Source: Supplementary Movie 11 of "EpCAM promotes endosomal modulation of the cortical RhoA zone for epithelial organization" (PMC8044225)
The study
The authors silence EpCAM, an epithelial transmembrane protein, in human intestinal Caco2 cells plated sparsely on collagen, and study cell shape, actomyosin and the location and traffic of active RhoA.

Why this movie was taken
It belongs to a set following active RhoA and a recycling endosome marker together in control and EpCAM-knockdown cells; this one is a knockdown cell (shEPCAM; which of the two shRNA clones is not stated). Red is AHPH-mCherry, a location probe derived from anillin that binds GTP-loaded (active) RhoA. Green is EHD1-GFP, a protein of the fast endocytic recycling pathway involved in scission of tubular endosomes. Single panel, live spinning-disc microscopy, one frame per second for 1 min; the clock runs from 00:00 to 01:00 (min:s). Scale bar 20 µm. Time since plating is not stated.

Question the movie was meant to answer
In a cell with EpCAM silenced, where are the active RhoA probe and the EHD1 compartments, how does each move, and how do they behave relative to each other over one minute?

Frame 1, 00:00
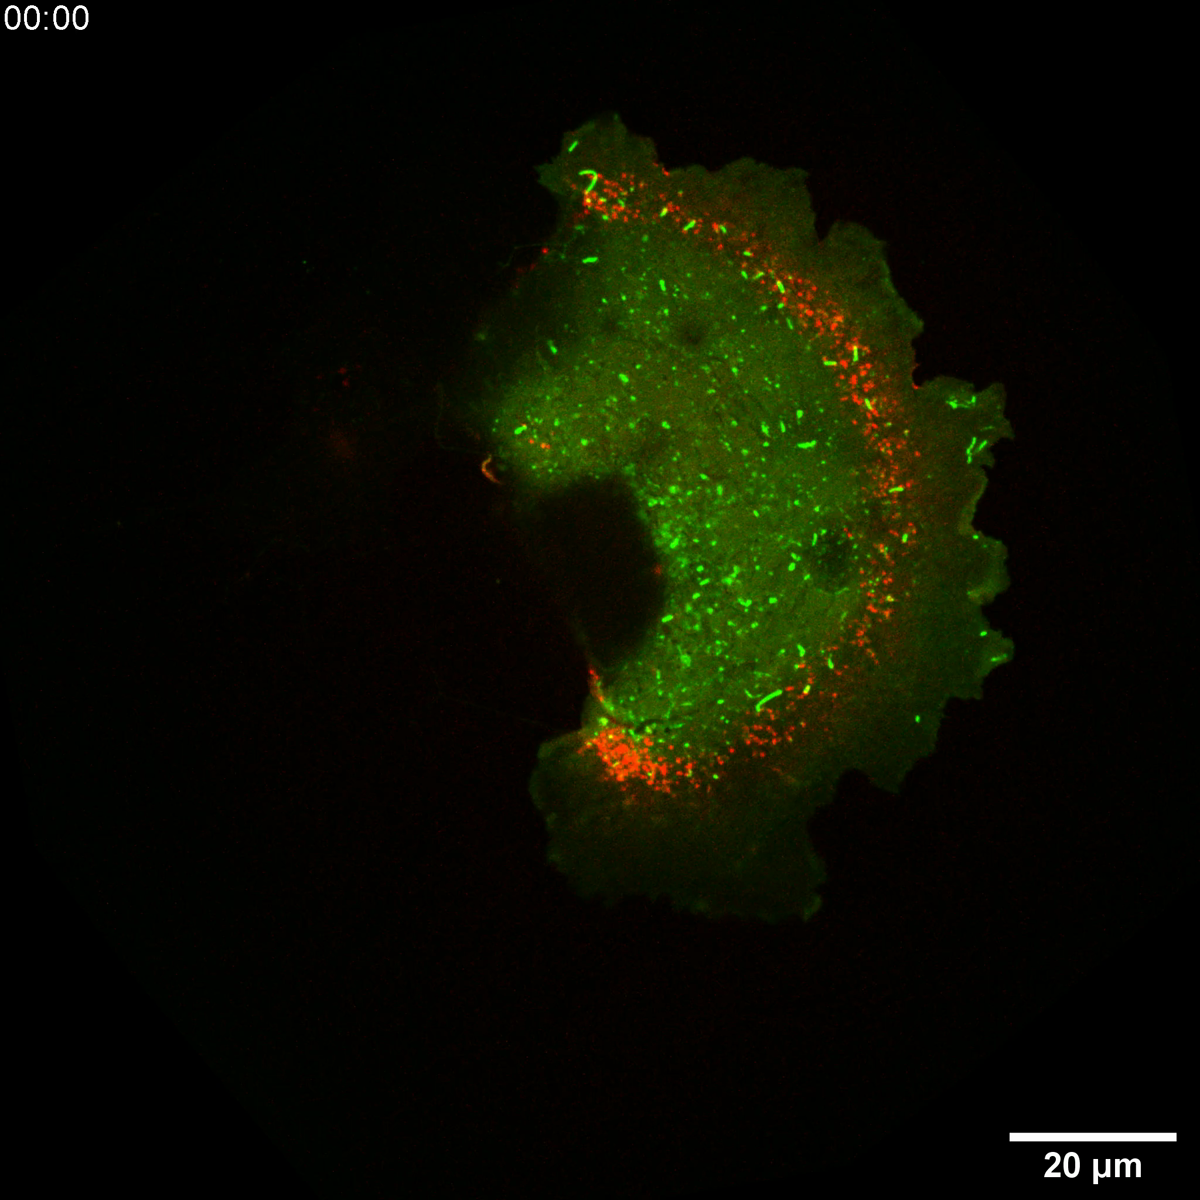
A single Caco2 cell spreading on collagen balances protrusion at its rim against actomyosin contraction further in. RhoA-GTP drives that contraction by activating ROCK and formins. Recycling endosomes return membrane and proteins to the surface, and EHD1 helps cut their tubules into carriers (PMC6281616). In other work, active Rho GTPases have been found on endosomes (PMC6646525), so the movie asks whether active RhoA moves with this pathway when EpCAM is missing.

This EpCAM-depleted cell is strongly polarised: a broad, scalloped lamella runs around its convex side, while the opposite side is concave. The AHPH probe reports active RhoA as a belt of discrete puncta, most of them 4 to 14 µm behind the protruding edge, with a dense cluster at one end of the arc and a smaller one at the other. The lamella outside the belt has few puncta, so RhoA activity is probably concentrated at the lamella–cell body boundary, where transverse actomyosin arcs often lie, though actin is not labelled here.

EHD1 marks dots and short tubules across the cell body, densest near the concave side, with a few at the lamellar tips. Most puncta carry one marker, yet about three in ten EHD1 spots inside the belt also carry AHPH, over twice the overlap expected by chance there, and almost none in the cell body do. Some shared or attached compartments are therefore likely; whether they last, one frame cannot show.

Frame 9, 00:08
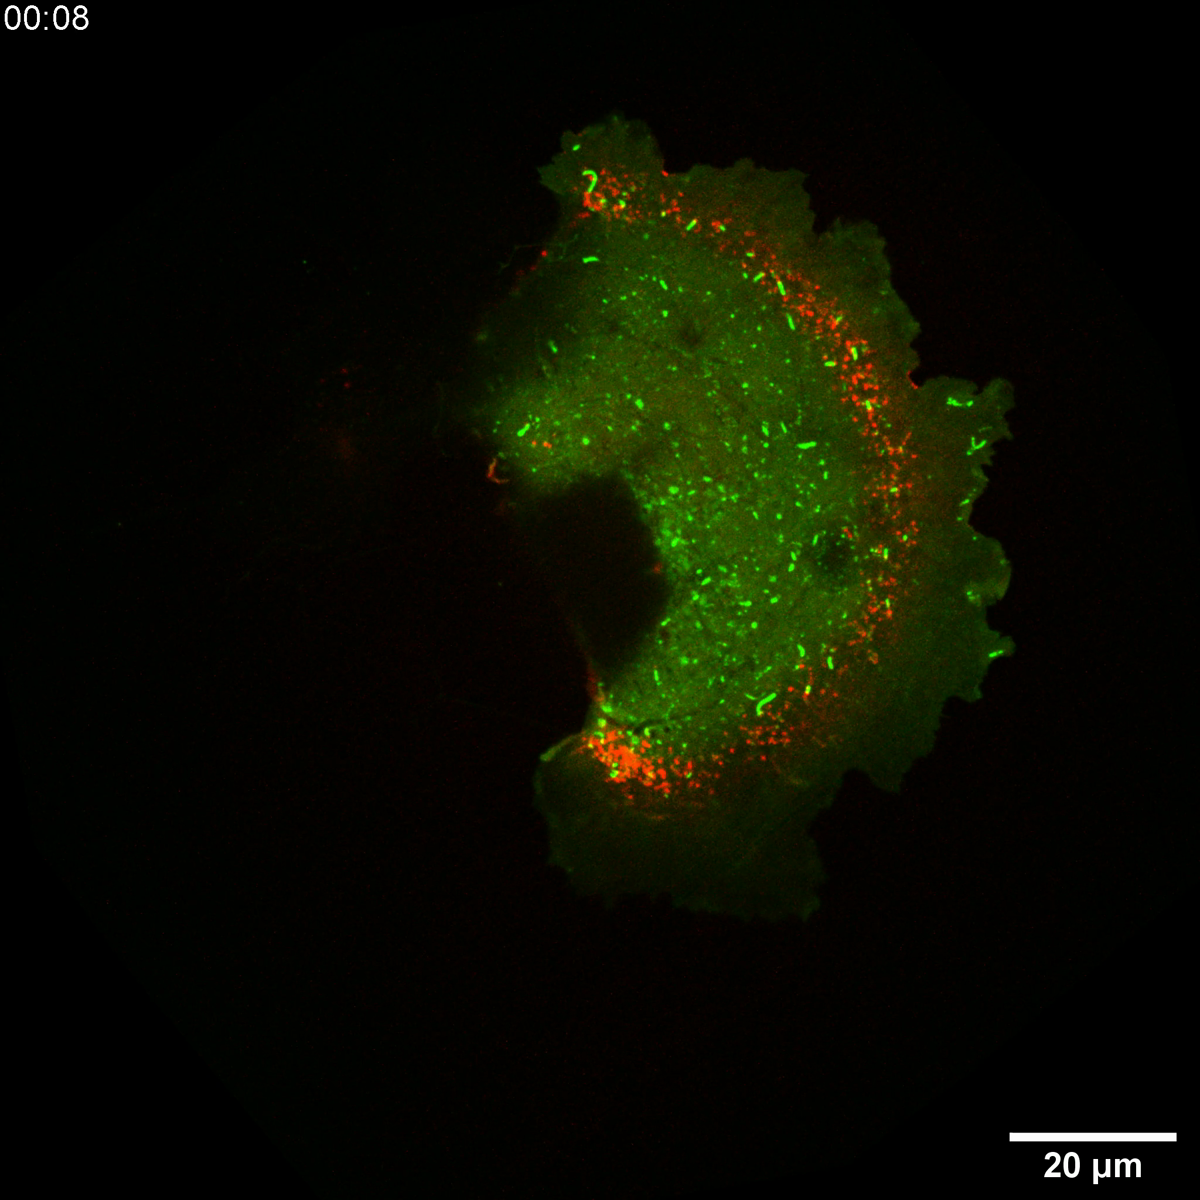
The cell holds its RhoA activity in a standing zone while the recycling membranes rearrange around it. Over eight seconds the AHPH belt and its two end clusters stay in place, although the fine pattern of puncta shifts. This suggests local exchange or jostling within a stable contractile zone, but the frames do not separate probe turnover from movement.

EHD1 compartments behave in at least two ways. Many longer tubules stay put and flex: the hooked one at the cell tip curls more tightly while its inner end stays planted on an AHPH-rich patch, and the long one along the inner edge of the belt bends, with no clear scission in either. They are probably tethered to cytoskeleton or membrane, and for the hooked one the tether may lie in the RhoA-rich patch. Small dots are more changeable, and the lone one in the outer lamella is lost, by transport, fusion or leaving focus.

The outline barely advances, but a ridge brightens at the rim beside the dense RhoA cluster in both markers, as a small ruffle or fold of membrane would.

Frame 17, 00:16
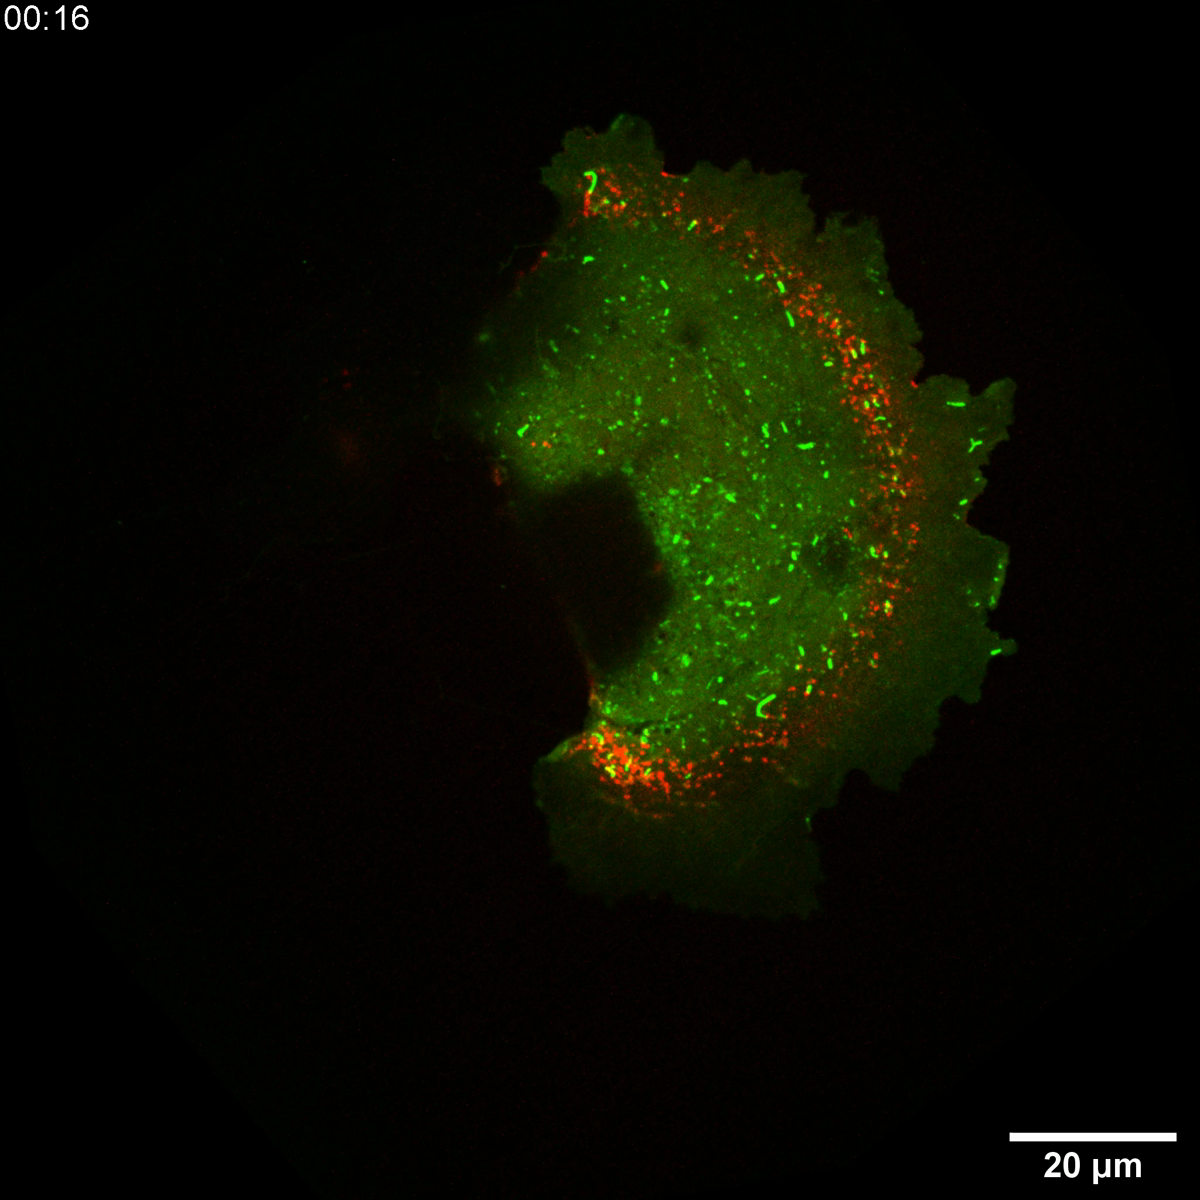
The cell remodels membrane at its margin while the active RhoA belt stays anchored behind it. One lobe of the convex lamella changes from a rounded bulge to a straighter, squared edge within a few seconds, its upper shoulder filling out by perhaps 1–2 µm, and EHD1 signal comes to line that edge. A fold or ruffle flattening would explain this; EHD1 might be on tubules beneath the edge or on the folded membrane itself. AHPH does not visibly gather at this lobe, so the reshaping proceeds without a detectable local rise in active RhoA.

Inside the belt, behind that lobe, AHPH builds up on a short EHD1 tubule until the two signals overlap over most of its length. EHD1 changes little, so the probe is probably arriving on, or pressing against, a compartment that was already there. It does not travel.

At the opposite, concave margin, a small AHPH-rich loop blurs and shrinks to a spot, by folding, retraction or leaving focus. Most long EHD1 tubules still hold position as they change shape: the curled one at the cell tip opens again, so its curling was reversible flexing.

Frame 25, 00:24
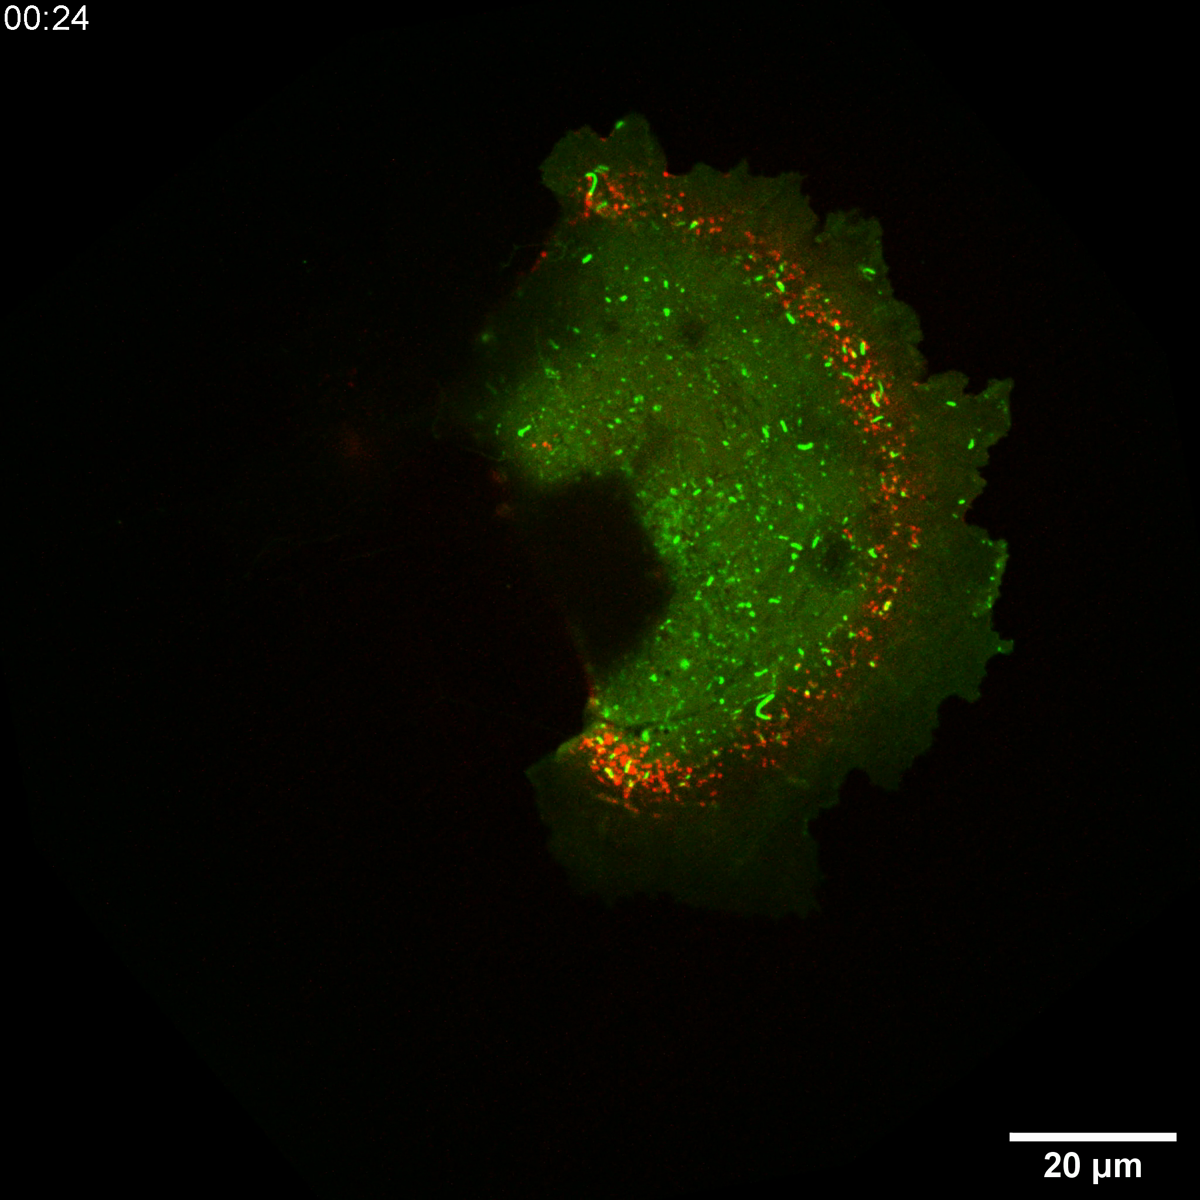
The cell loses EHD1 membranes from parts of its outer lamella while the contractile zone behind stays in place. In the pointed lobe, a straight EHD1 tubule and a forked one next to it both shorten to stubs, and EHD1 along the squared edge breaks into separate puncta. Scission, retraction, tilting out of focus or loss of EHD1 could each explain this, and no released carrier can be followed. A short tubule brightens in another lobe, so the loss is not uniform.

The ridge beside the dense RhoA cluster fades as that corner extends about 1 µm, which fits a fold flattening outward. The cluster itself does not follow, but faint AHPH streaks parallel to its outer face have become clear, perhaps active RhoA along actomyosin bundles.

The AHPH belt keeps its position, while an AHPH spot in a notch between lobes fades to a smear. Within the belt the two markers relate in different ways. One EHD1 tubule lengthens and curves with AHPH on only part of it, whereas the short tubule that had gained AHPH is now matched along nearly its whole length, best explained by a shared or tightly attached membrane.

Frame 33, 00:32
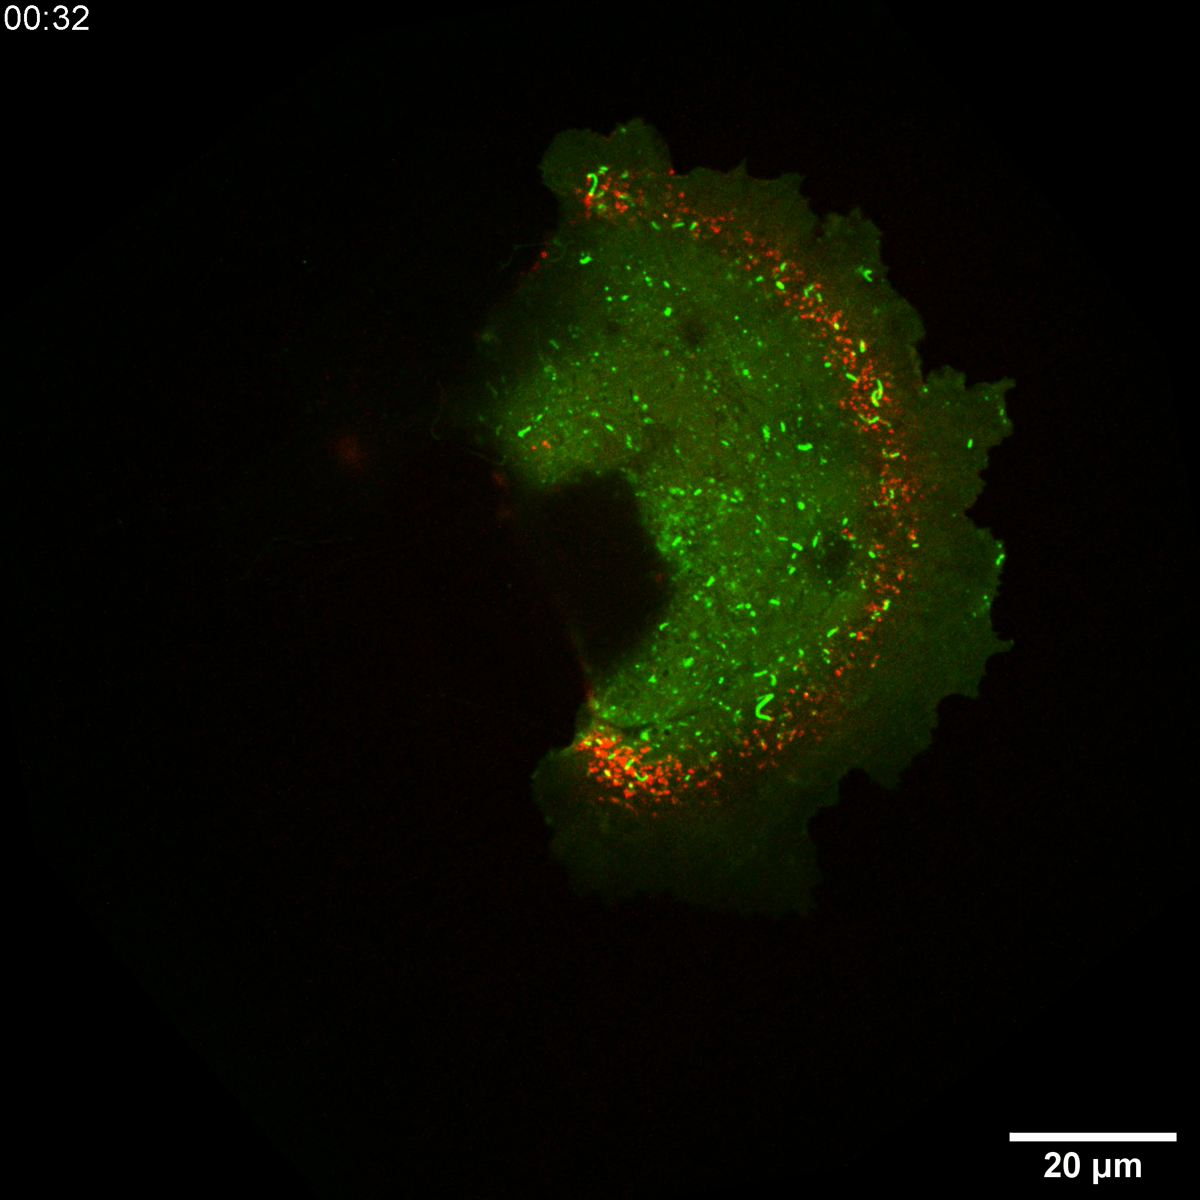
The cell keeps reshaping its recycling membranes inside a contractile zone that barely moves. Where the AHPH belt is brightest, a thin EHD1 tubule reaches down alongside the curved one, and the pair makes a loop that closes into a bright, thick hook, so two tubules meeting explains it better than one bending. A shorter tubule lies beside them. AHPH covers part of the pair but does not follow its whole outline, while the short tubule elsewhere in the belt still carries both markers. The long tubule on the belt's inner edge sharpens into an angular bend without breaking, and an AHPH spot stays at its tip, a possible point of attachment.

At the rim, most EHD1 puncta lining the squared lobe fade, leaving the strongest near its upper corner. An EHD1 dot in the neighbouring lobe also disappears, by transport, dispersal or loss of focus.

The lamella corner beside the dense RhoA cluster, which had extended, now rounds and pulls back by about 1 µm. The earlier extension was therefore part of a fluctuation, not steady advance. The cluster stays put, so a local change in contractility cannot be read from it.

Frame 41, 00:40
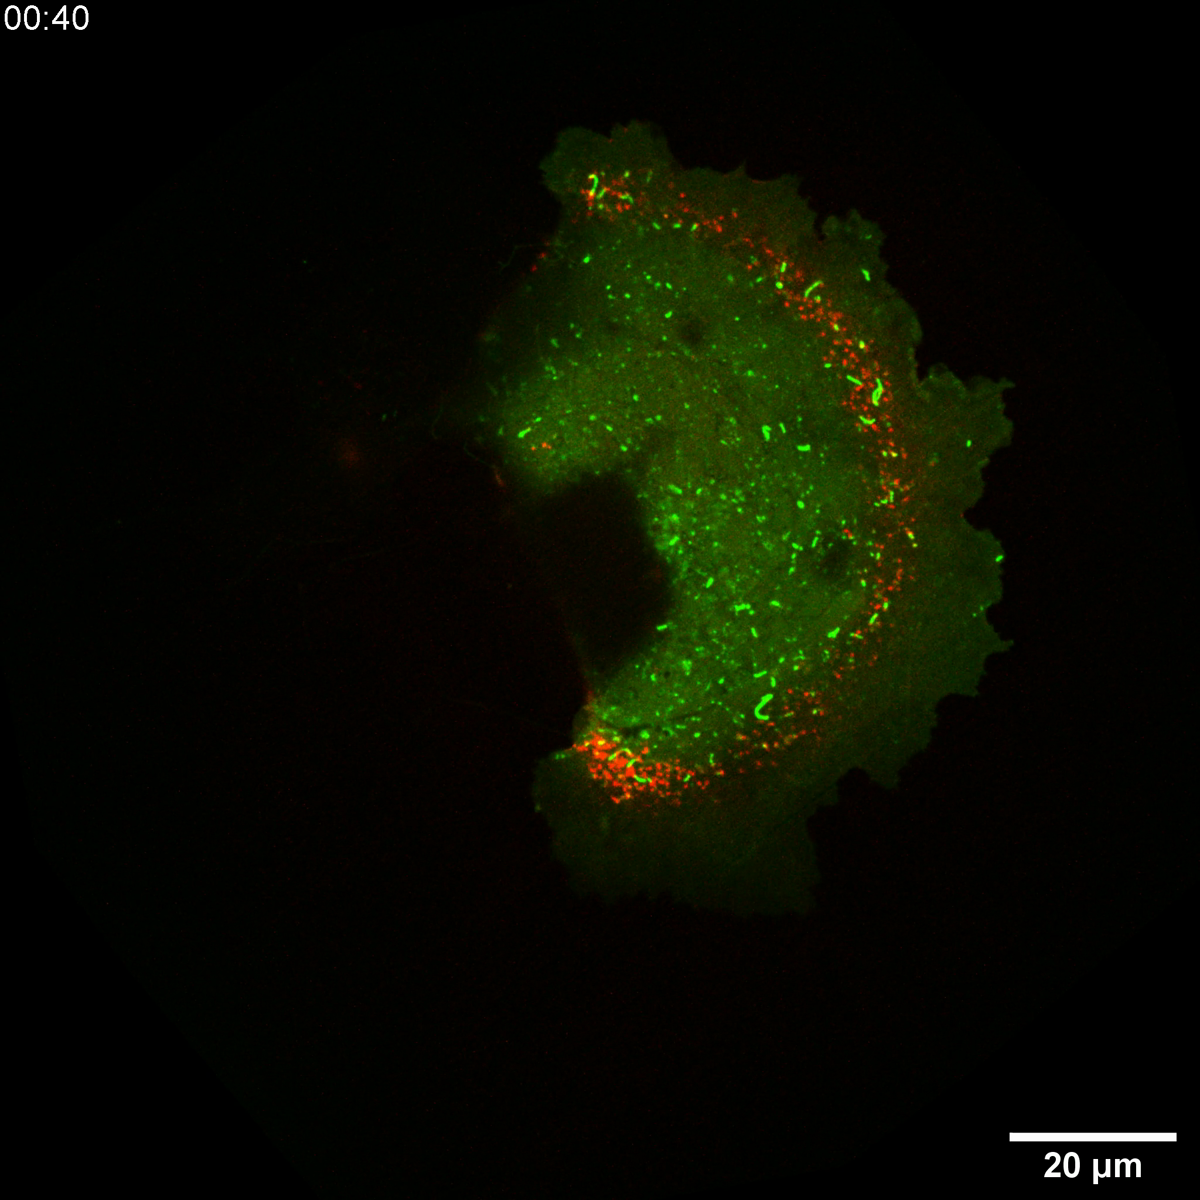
The cell keeps its active RhoA zone in place while RhoA probe and EHD1 membrane join and part within it. The short tubule that had carried both markers loses about half its AHPH within a few seconds and then more, while its EHD1 changes far less. The probe can therefore leave a recycling tubule that stays behind, by RhoA inactivation or by separation of two attached membranes.

About 4–5 µm outside the belt, a faint spot carrying both markers becomes distinct in the lamella. In the densest RhoA cluster, an arched EHD1 tubule becomes distinct beside a shorter one, by elongation, EHD1 recruitment or movement into focus. AHPH overlaps part of the arch, but crowding there makes this hard to interpret.

The long tubule on the belt's inner edge relaxes into a smooth hook and stays whole, and the AHPH spot at its tip is gone, so that contact was temporary. Farther along the belt, a bent EHD1 profile becomes a straighter rod about 2 µm long, while the thick hook in the brightest stretch persists.

The outer margin is nearly stationary, although the pointed lobe's shoulder brightens slightly, possibly as a small fold.

